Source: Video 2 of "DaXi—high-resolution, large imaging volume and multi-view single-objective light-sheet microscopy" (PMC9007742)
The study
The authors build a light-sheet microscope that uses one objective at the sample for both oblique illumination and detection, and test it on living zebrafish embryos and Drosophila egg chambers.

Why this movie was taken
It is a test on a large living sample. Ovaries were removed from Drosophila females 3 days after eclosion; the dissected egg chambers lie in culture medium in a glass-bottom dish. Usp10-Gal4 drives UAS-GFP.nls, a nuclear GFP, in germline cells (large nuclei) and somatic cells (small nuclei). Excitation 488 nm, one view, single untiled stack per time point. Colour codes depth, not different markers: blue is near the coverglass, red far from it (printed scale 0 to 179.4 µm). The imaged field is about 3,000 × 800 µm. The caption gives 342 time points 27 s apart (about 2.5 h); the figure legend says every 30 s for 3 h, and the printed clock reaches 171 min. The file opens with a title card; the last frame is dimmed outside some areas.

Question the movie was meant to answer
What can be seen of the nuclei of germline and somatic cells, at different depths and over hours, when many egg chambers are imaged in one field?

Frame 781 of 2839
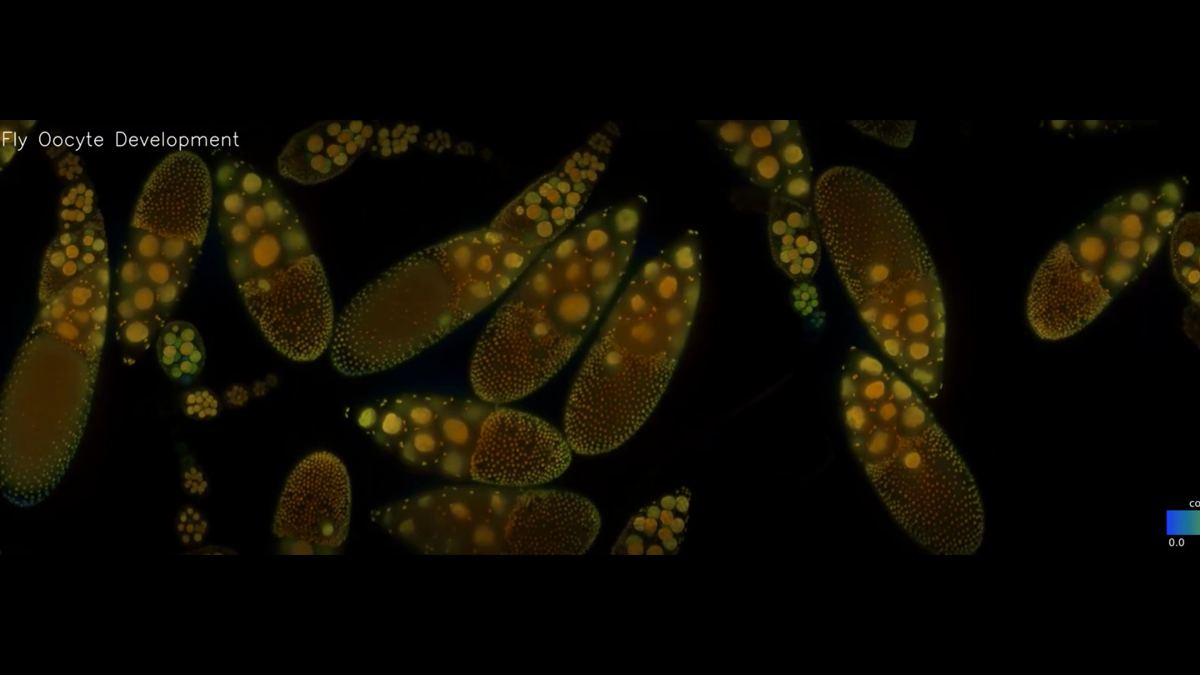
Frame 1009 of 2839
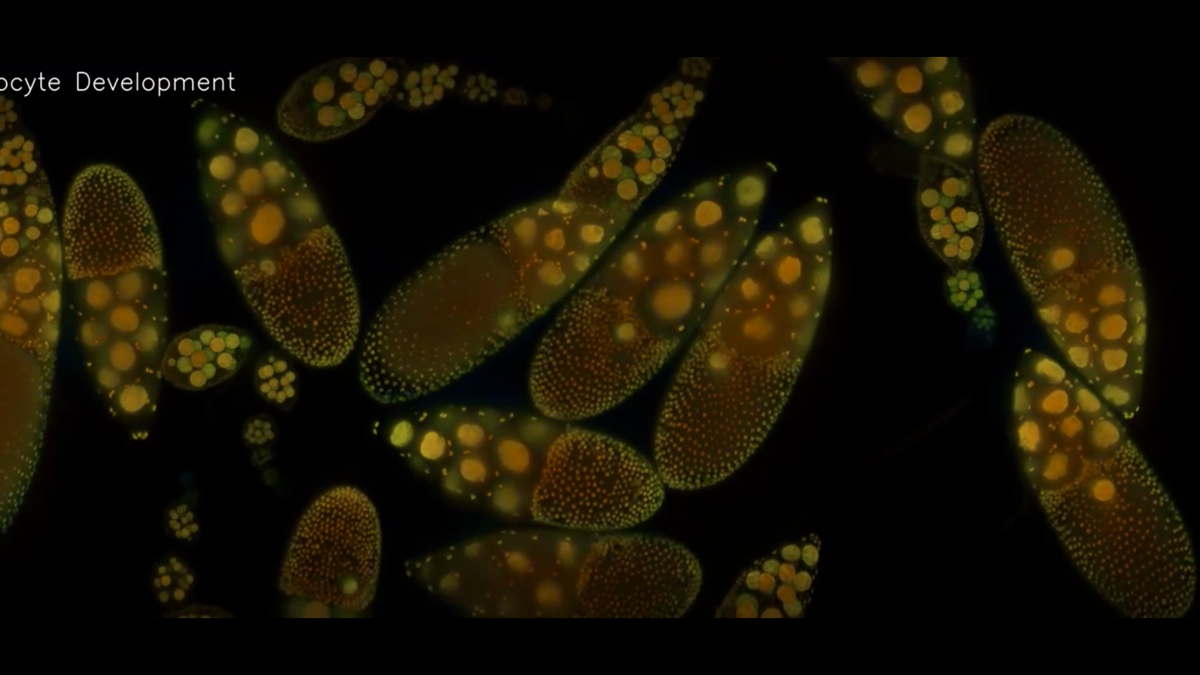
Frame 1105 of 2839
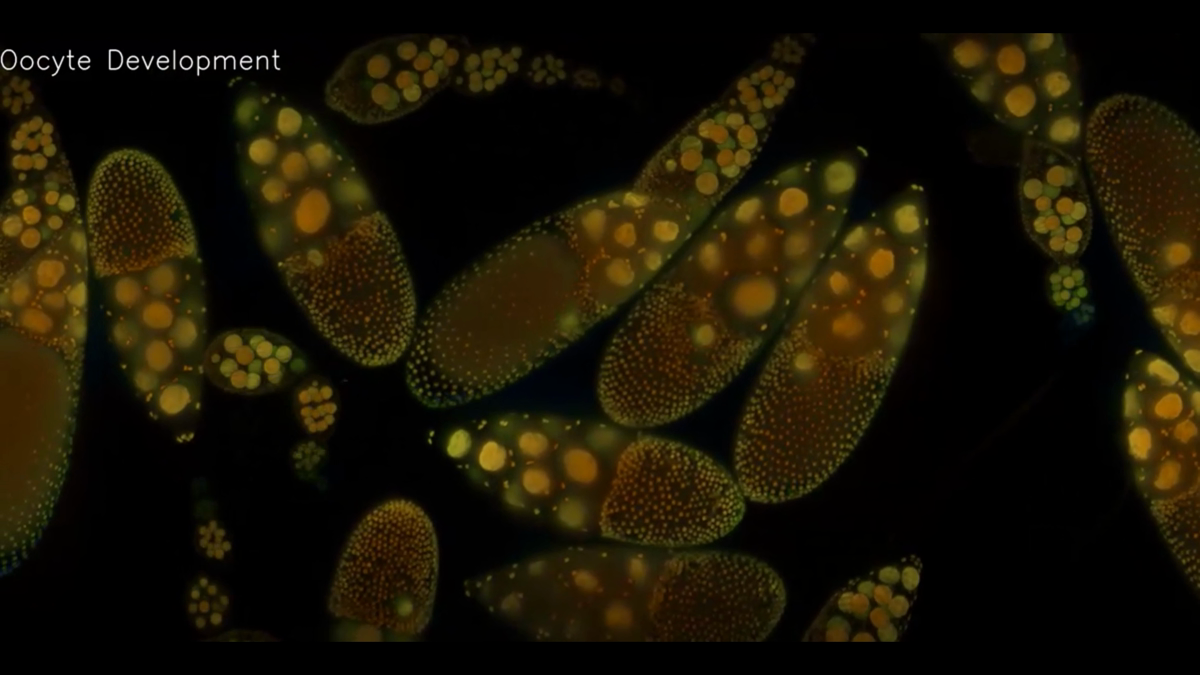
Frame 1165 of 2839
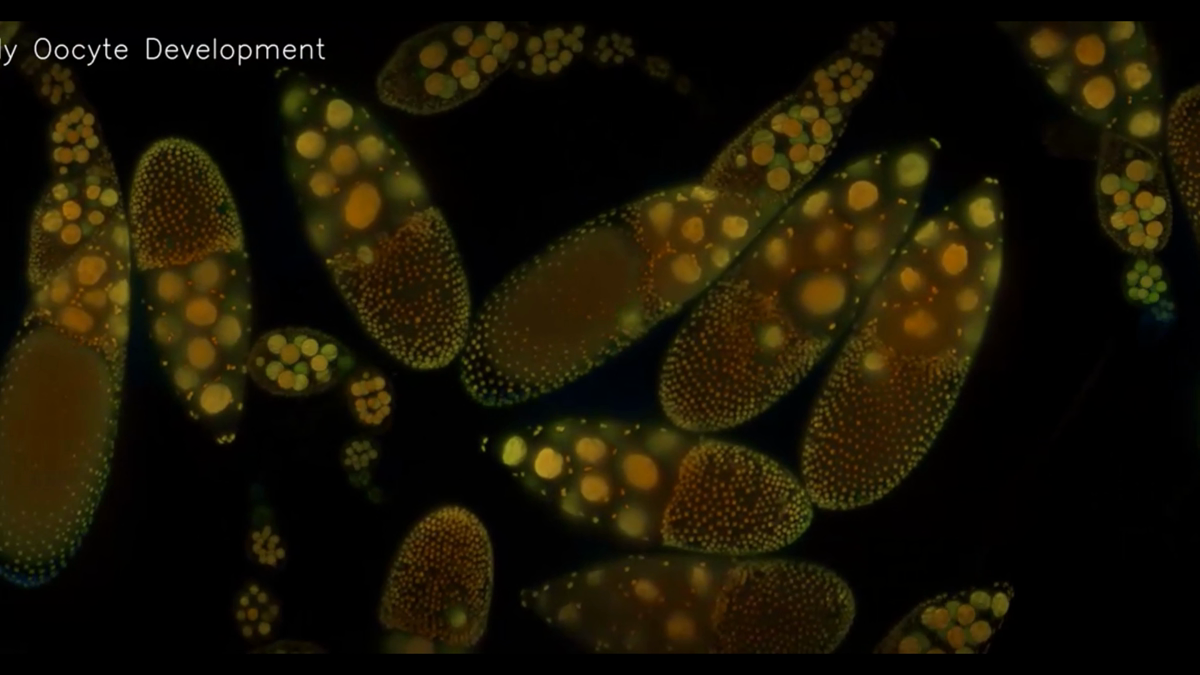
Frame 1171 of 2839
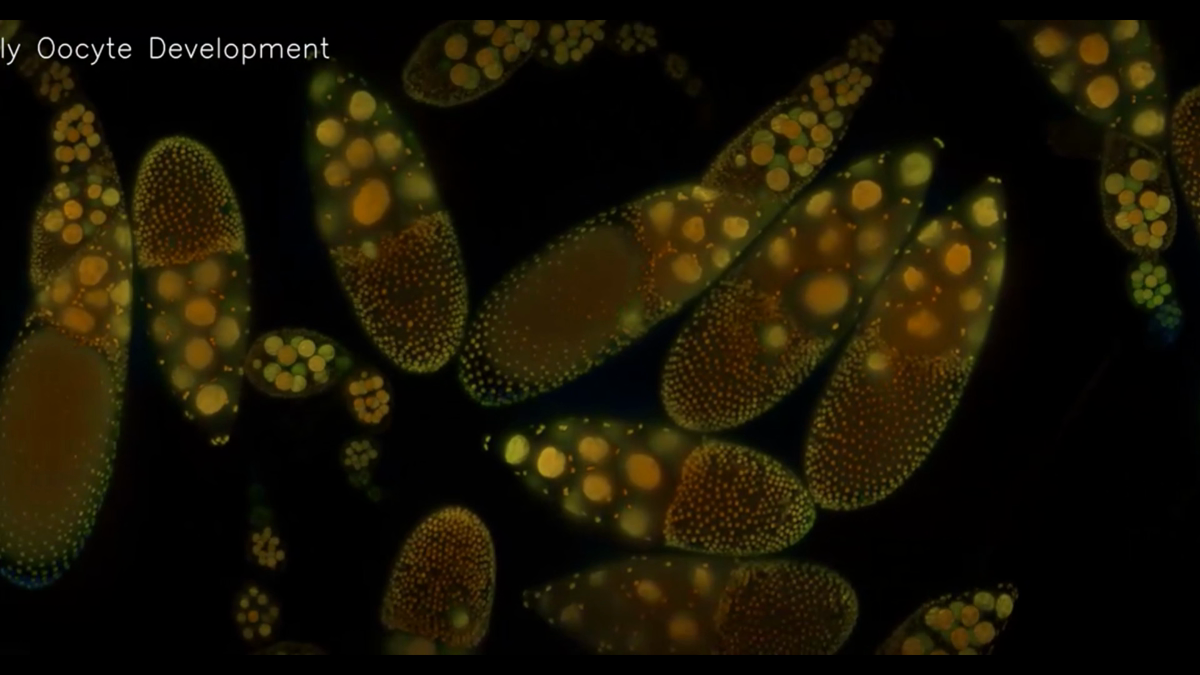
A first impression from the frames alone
A somatic-type UAS reporter appears strongly active in nurse cells. GFP.nls fills nurse-cell nuclei in even the smallest visible cysts, and they are as bright as or brighter than most follicle nuclei. From general knowledge, classic pUAST transgenes are usually weak or silenced in the female germline, partly through piRNAs against their hsp70-derived sequences. I believe this stock is of that type, but that must be checked. If so, robust germline signal is unexpected. It could mean an unusually strong driver, a permissive insertion site or failed silencing. Autofluorescence is unlikely because the signal is nuclear.

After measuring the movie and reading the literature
Germ cell nuclei glow in fly egg chambers
In all nine egg chambers and young cysts measured, nuclear GFP fills the germline nurse cells, as the source paper already says and shows, but without controls or a confirmed reporter vector nobody can tell from this movie whether a usually germline-silenced reporter has escaped silencing.

What would decide the interesting question is missing: no driver-only or UAS-only ovary, no confirmed vector, no cross to a known germline driver. None can be recovered from the movie, so cause and mechanism are untested.

What is seen is simple. Nurse cells are germline cells with very large nuclei, and those nuclei contain GFP in 9 of 9 units measured: five larger chambers, two younger ones and the two smallest resolved cysts. Others look alike but were not counted. In 5 of 5 paired chambers nurse nuclei peak 1.4-1.8 times above follicle nuclei, and the signal is stable in the regions tracked.

Several measurements narrow the first reader's claim. Follicle nuclei are only 3-4 pixels wide; correcting for blur brings the ratio to about 1.0-1.6, or lower with stronger blur, and the paper's enlarged panels show comparable brightness in older chambers. So the larger chambers support 'comparable', not 'brighter'. The smallest cysts are about as bright as follicle nuclei elsewhere (57-76 against a median of 67). Both germaria checked are dim and diffuse, three to five times below the next cyst. The one oocyte nucleus measured is dimmer than its nurse cells.

The interpretation rests on the premise that this reporter is pUASt, which no opened source confirms. If so, weak germline signal is expected: Hsp70 piRNAs repress UASt after the earliest germarium region, and a second study found UASt GFP only weakly, in region 1. Another piRNA-targeted reporter likewise escapes mainly in the germarium. The movie shows the opposite order. That fits escape from silencing, but equally a driver that switches on after the germarium, with GFP maturing and accumulating later. Nor is there a UASp reference to say how strong this signal is.

The best reading is ordinary: a driver active in both germline and soma, and a reporter insertion that works in both. Nuclear localisation makes autofluorescence unlikely; driver-independent expression remains possible.

The source paper reports the labelling: the Fig. 3 legend states it and the figure shows it. I found no discussion there of why it works. The supplement text adds only acquisition settings. The other movies hold no fly tissue by their captions; the one opened shows none in sampled frames.

Interest is low. The nearest known paper is PMC5972414; what is left is a possible exception to it, needing the construct record, single-transgene controls and a nos- or vasa-Gal4 cross.

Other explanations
1. pUASt reporter escaping Hsp70-piRNA silencing (about 30%). For: published UASt GFP is far below UASp in female germline except germarium region 1, and absent except weakly in region 1 in a second study; here 2 of 2 germaria are dim and nurse cells bright, the reverse. Against: vector unverified; drivers differ, and a late-onset driver plus GFP lag gives the same profile.
2. pUASt only partly silenced; strong driver, stable GFP concentrated in nuclei and display scaling make weak expression look strong (about 30%). For: gain unknown, nuclear import concentrates GFP, big nuclei suffer little blur loss. Against: follicle nuclei under the same display are not clearly brighter, except possibly after the largest blur correction.
3. Germline-permissive vector, or stock different from the one listed (about 20%). Not tested; no source opened gave the construct.
4. Driver-independent GFP: leaky UAS or a marker carried by the stock (about 12%). No control excludes it.
5. Autofluorescence or bleed-through (about 3%) as the nuclear signal. Against: nuclear restriction, background near 0. Diffuse signal in the late oocyte may be yolk autofluorescence or dumped GFP.
6. GFP moving from soma (under 2%). Inference: too large for gap junctions, and rims of the two young chambers are dimmer than their nurse cells.
Remainder unassigned. Rivals 1-3 are alternative versions of the best explanation and together make up its 80%.

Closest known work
Nearest: PMC5972414 (opened): Hsp70 piRNAs silence UASt in the female germline; UASt GFP is much lower than UASp except in germarium region 1; Hsp70 deletion or rhino knockdown restores it. Same: UAS-GFP in germline. Differs: vasa-Gal4, non-nuclear GFP, defined vectors and sites. Left as new: only a possible exception, with vector and driver profile unverified.
PMC8564522 (opened in passages): with nos-Gal4, UASt-EGFP is not expressed in adult ovary germline except weakly in region 1. Same difference.
PMC3936749 (opened in passages): a UASp-GFP reporter targeted through Idefix sequence is silenced or faint in nurse cells; its antisense form is released in germarium cysts, and excising the target restores strong GFP. Different transgene.
PMC7205450 (opened in passages): T2A-Gal4 lines with BL#4775 'UAS-GFP' in ovary; the passages show somatic follicle patterns and use GFP-tagged proteins for germline. Another stock, nothing on germline escape.
PMC5898912 (opened in passages): T2A-GAL4 library; no hit for Usp10, 76169 or ovary.
PMC8733420 (opened in passages): germline RNAi toolkit; context only.

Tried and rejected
Rejected: display saturation (nurse values below 255), fading (tracked regions stable), autofluorescence as the main nuclear source. Rejected as unproven: that nurse nuclei are truly brighter in larger chambers. Local-threshold segmentation merged follicle nuclei and was replaced by blob detection. Hand-placed rim points may miss nuclei. One fading chain of cysts gave 95th percentiles 60, 39, 28, 20, 9; it fits the dim germaria but may also fade with depth or field edge, so it is not used as a stage series. Ten searches found no report of BDSC-4776 in germline or Usp10-Gal4 in ovary; this covers only titles and abstracts in open PMC.

